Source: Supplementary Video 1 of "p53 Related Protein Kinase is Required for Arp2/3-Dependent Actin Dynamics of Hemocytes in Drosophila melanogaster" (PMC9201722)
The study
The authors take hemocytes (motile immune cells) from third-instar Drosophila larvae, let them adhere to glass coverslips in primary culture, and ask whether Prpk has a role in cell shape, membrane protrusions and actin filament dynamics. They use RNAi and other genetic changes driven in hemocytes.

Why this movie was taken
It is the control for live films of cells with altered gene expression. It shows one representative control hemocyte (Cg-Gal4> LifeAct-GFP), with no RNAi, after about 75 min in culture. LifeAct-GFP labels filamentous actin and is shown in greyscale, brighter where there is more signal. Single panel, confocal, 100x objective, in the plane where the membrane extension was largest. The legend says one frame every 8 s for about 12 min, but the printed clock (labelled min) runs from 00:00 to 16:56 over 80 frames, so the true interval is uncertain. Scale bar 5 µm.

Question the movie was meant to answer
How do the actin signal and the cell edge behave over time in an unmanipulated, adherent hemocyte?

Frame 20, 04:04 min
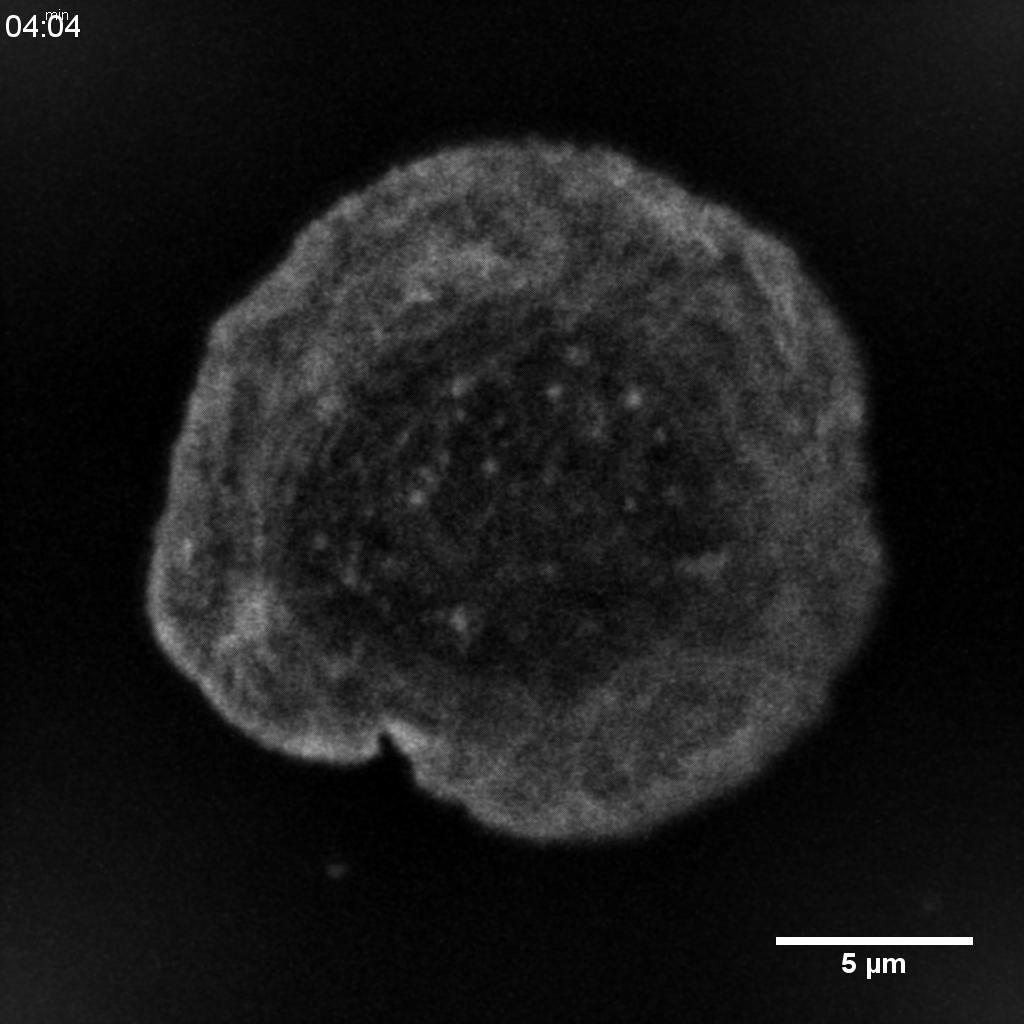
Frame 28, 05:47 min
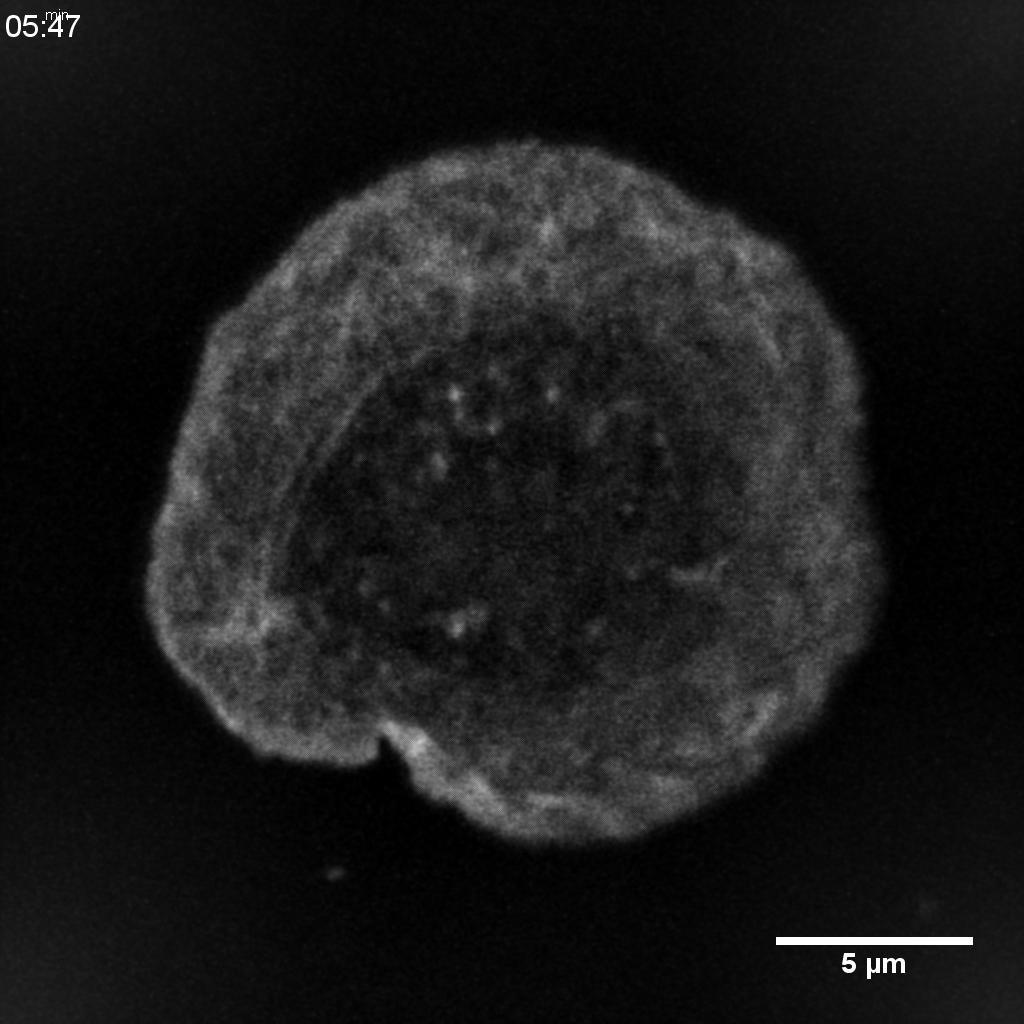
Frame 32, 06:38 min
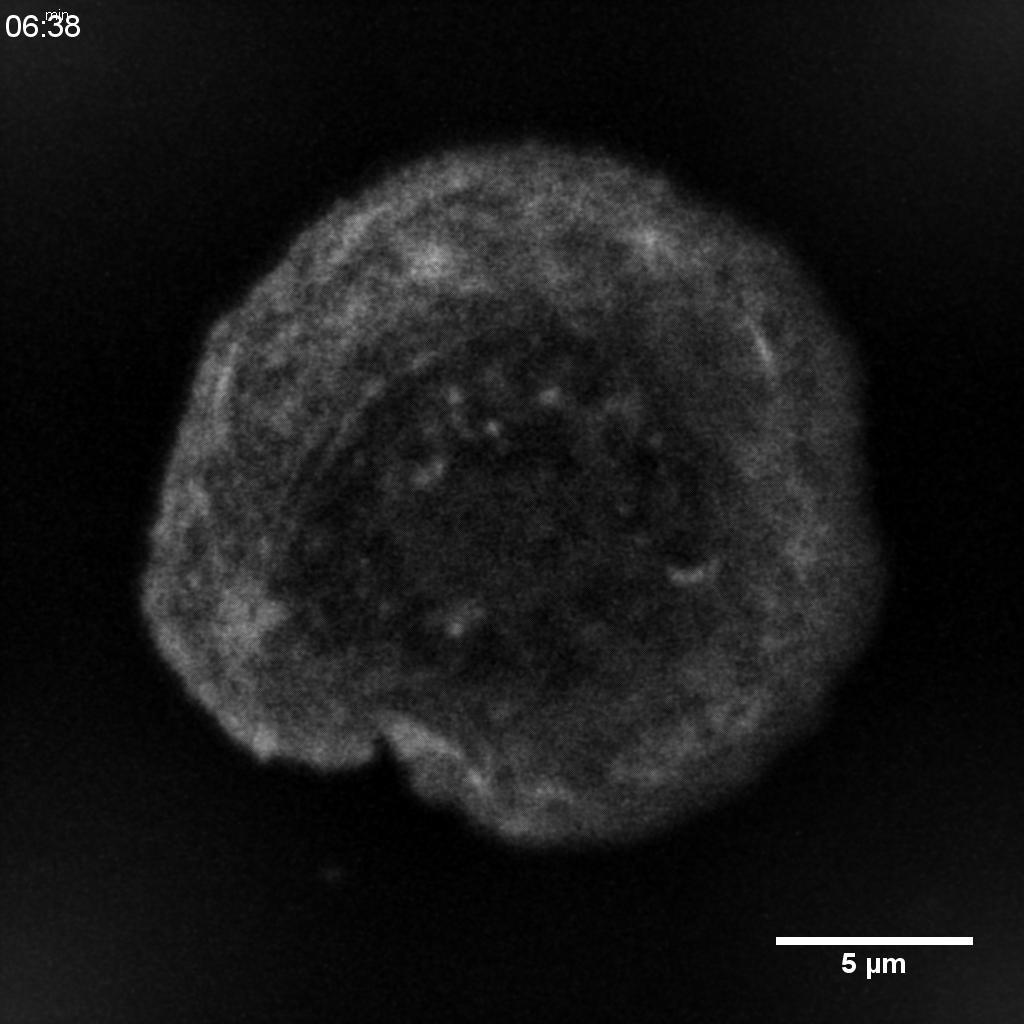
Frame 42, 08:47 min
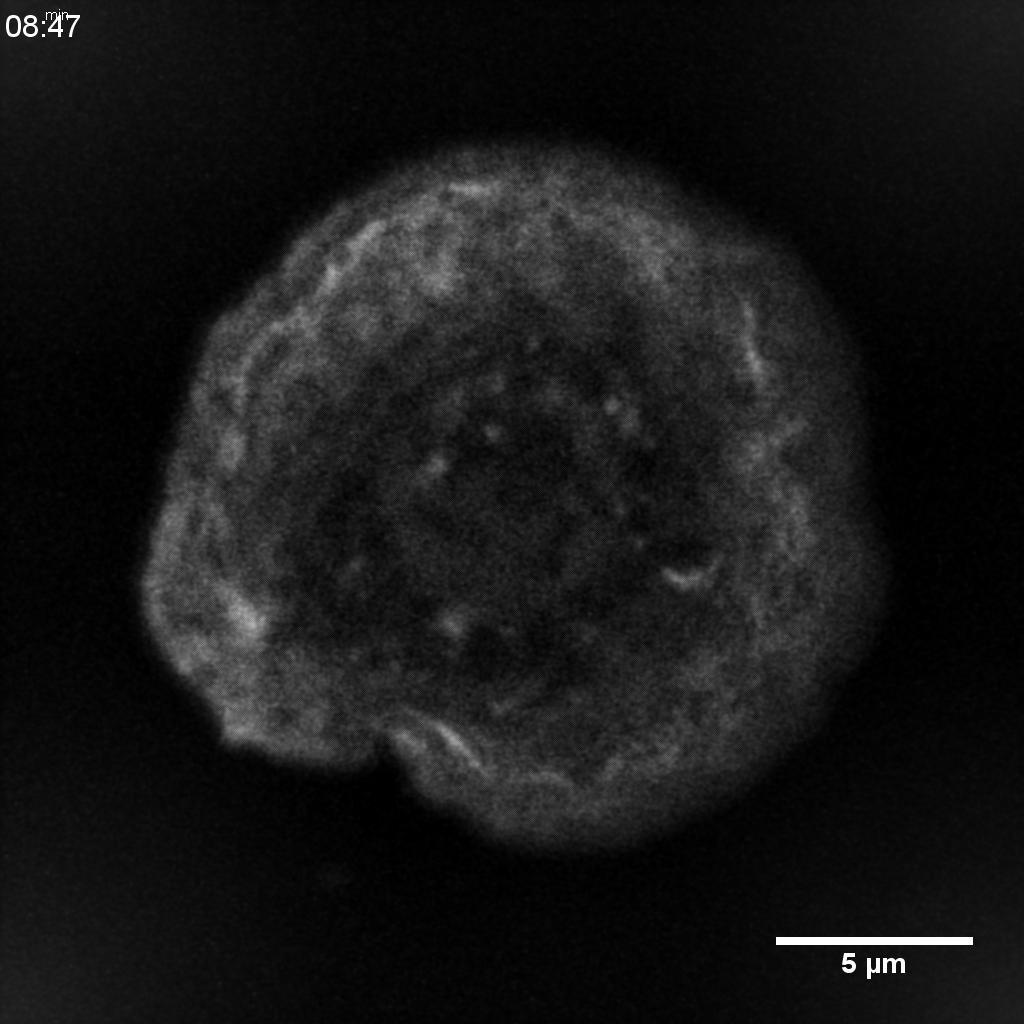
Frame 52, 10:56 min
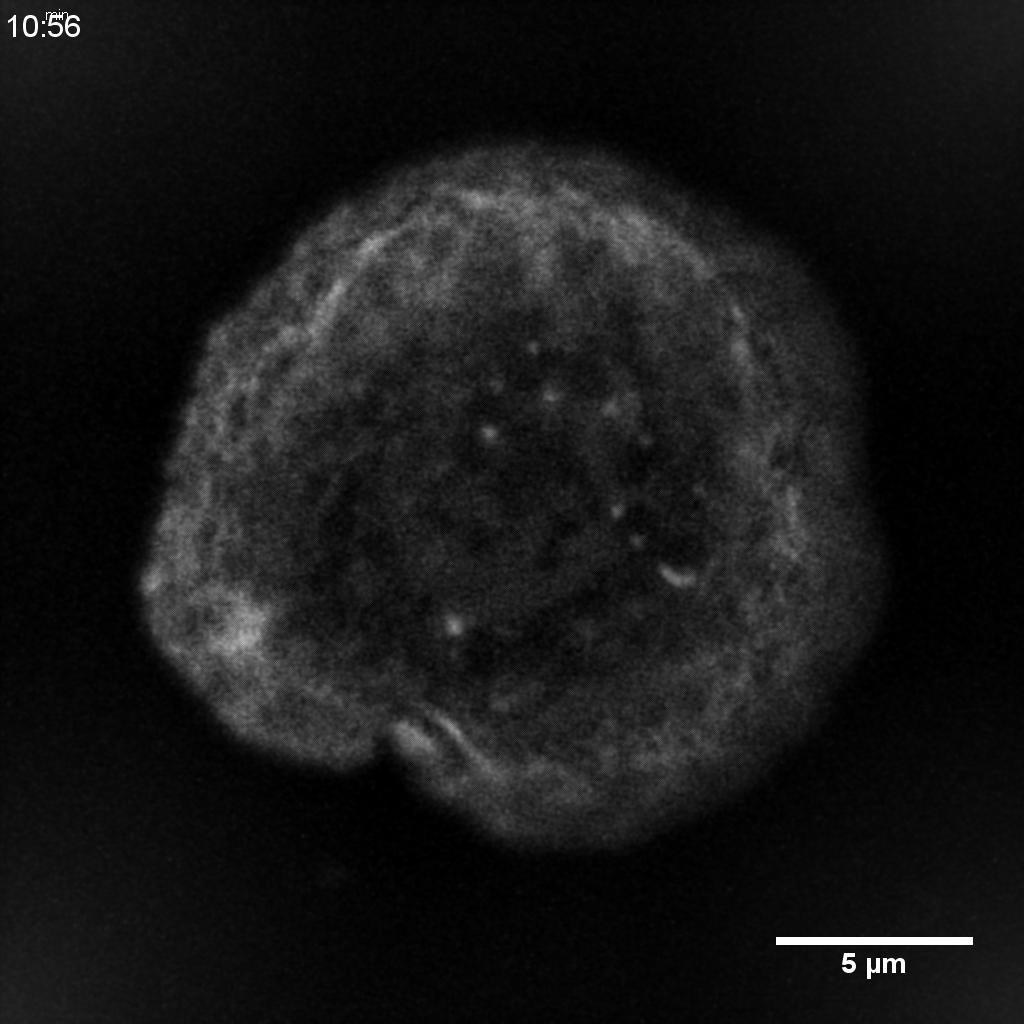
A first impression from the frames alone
A single stationary actin node anchors one end of the transverse arc and gets denser while the surrounding lamella dims. Seen: a diffuse patch becomes a node with short strands pointing toward the edge (frames 19-21). The fine inner arc ends on it (frames 25-30). The node then loosens, recondenses (about frames 37-39) and contracts to a compact core that is the strongest LifeAct signal in the cell by frames 64-77. Other arcs and ridges shift inward, but the node barely moves beyond drift. No other site in the cell does this. Inference: it could be an adhesion-linked anchor, a self-gathering actomyosin aster, or a podosome-like or phagocytic column rising from the glass. Gaining signal while most of the cell dims argues against simple bleaching or defocus, but a focal plane rising toward the node's densest level could produce the late brightening. Frame 1 is excluded because it mixes in end frames.

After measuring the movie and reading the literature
Stationary actin clump grows as surrounding network dims
In the one normal fly immune cell filmed, a patch of actin about one micrometre wide stays almost still and roughly doubles in brightness while the actin sheet around it creeps inward and dims; actin flows towards it in the later part of the film, but a rising focal plane may add to the late brightening.

What cannot be tested comes first: there is one control cell, one focal plane and one label, so cause, load and frequency stay open.

Hemocytes spread on glass carry a flat lamella whose actin creeps inward and is compressed where it meets the cell body. In the single control cell (1 of 1 filmed; 0 of 3 altered cells in Videos 2-4), one spot near that boundary, behind the lobe by the cleft, stays put and grows.

The node is real. Its core rose from about 82 grey levels at frame 8 to 121 at frame 17, sagged to 105, then climbed to 188 at frame 71. It moved about 0.27 µm over frames 21-69, comparable to drift of a speck outside the cell, and strands ran into it at frames 19-31. It hardly narrowed, and it switched between two clumps near frame 50.

Focus is the main danger. The speck shows a stable plane over frames 10-26, so the first rise is in focus; but other patches brightened then too, so early assembly is not special. Through the largest focus shift the core changed little (107 to 118), and other sites gained more. At frames 48-67, with focus high and only slowly changing, the node gained most in the cell while the cell median fell and only 3.5% of pixels rose clearly. Focus alone fits this poorly, but a column densest in the upper plane is not excluded.

Flow gives the mechanism a lead. With all windows touching the node removed, lamellar texture converges on it from all four quadrants at frames 31-48 and 51-70 (85th and 94th percentile of sites), but not at 11-27 (35th). Artificial static spots elsewhere did not create such inflow. Other boundary sites are equal or stronger sinks, so the node is not uniquely convergent. Local assembly followed by capture of flowing actin is inference.

All frames are a wrapped average of about five; end frames were not used.

The paper plots only edge velocities from this film. Its Figure 7 shows phospho-myosin around the same boundary in a fixed control cell, and Figure S4 small Arpc1-positive dots on one side in another; both make contractile or Arp2/3-built nodes plausible without showing one.

Nearest known is flow compression around hemocyte bodies; HeLa cells on glass form actin stars and asters. What remains is one fixed, growing focus in one larval hemocyte: a new case of a known kind. 'Anchor of the arc' is not supported beyond contact. A z-stack with myosin, Arp2/3 and talin in several control cells would decide.

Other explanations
1. Focus rising through a pre-existing ridge or column, as main cause of the late rise (20%). For: debris and three edge sectors blur from f28; an upper-right ridge also gains; a column densest at mid-height would brighten then fade as seen. Against: first rise in stable focus; modest change (107 to 118) during the largest focus shift; late gain confined to the node. Not excluded without z-stacks.

2. Adhesion-linked anchor or podosome-like column (10%). For: nearly fixed relative to the glass, strands end on it. Against: about 1 µm and ragged, two-clump rearrangement, brightest when the plane is above the glass debris. No marker.

3. Phagocytic/macropinocytic actin or a fold by the cleft (7%). For: near the cleft, visible in raised planes. Against: no cup, ring closure or vesicle seen.

4. Bleaching, saturation, scaling or splice (3%). Against: signal gains locally, no saturation, no jump except at wrapped ends.

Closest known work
Nearest: PMC11802916 (passages read). Embryonic Drosophila hemocytes: retrograde lamellar actin flow is compressed, with actin accumulating around the cell body. Same: cell type and flow sink at the body-lamella boundary. Left as new: one nearly fixed, growing focus on that boundary in a larval cell on glass, n = 1.

PMC5316839 (passages read): HeLa cells adhering to glass form actin vortices, then stars and asters, Arp2/3-driven and not myosin-driven. Same: core with arms during adhesion. Differs: cell type, basal cortex, many per cell.

PMC4398973 (passages read): colliding hemocytes; a Zyxin spot slows flow behind it and a stress fibre forms. Differs: needs cell contact.

PMC6171965 (passages read): actomyosin asters persisting minutes, myosin-rich cores. Differs: simulation, Xenopus cortex.

PMC5708734 (passages read): Arp2/3-dependent actin nodes without myosin II. Differs: sub-micron and mobile.

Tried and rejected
First node-tracking window cut off the node, redone in a check. First debris window missed the speck, corrected in a check. General edge-sharpness index was noisy and replaced. Punctum and crescent comparators jumped between objects; unused. Blob search also caught the scale bar (entries near y=929); ignored. Static-bright-spot bias as the source of apparent inflow: tested and rejected. Kymograph shows strands entering from the edge side, not quantified. Contraction to a smaller core: not well supported (half-width 22.5 px early, 19.5 late).

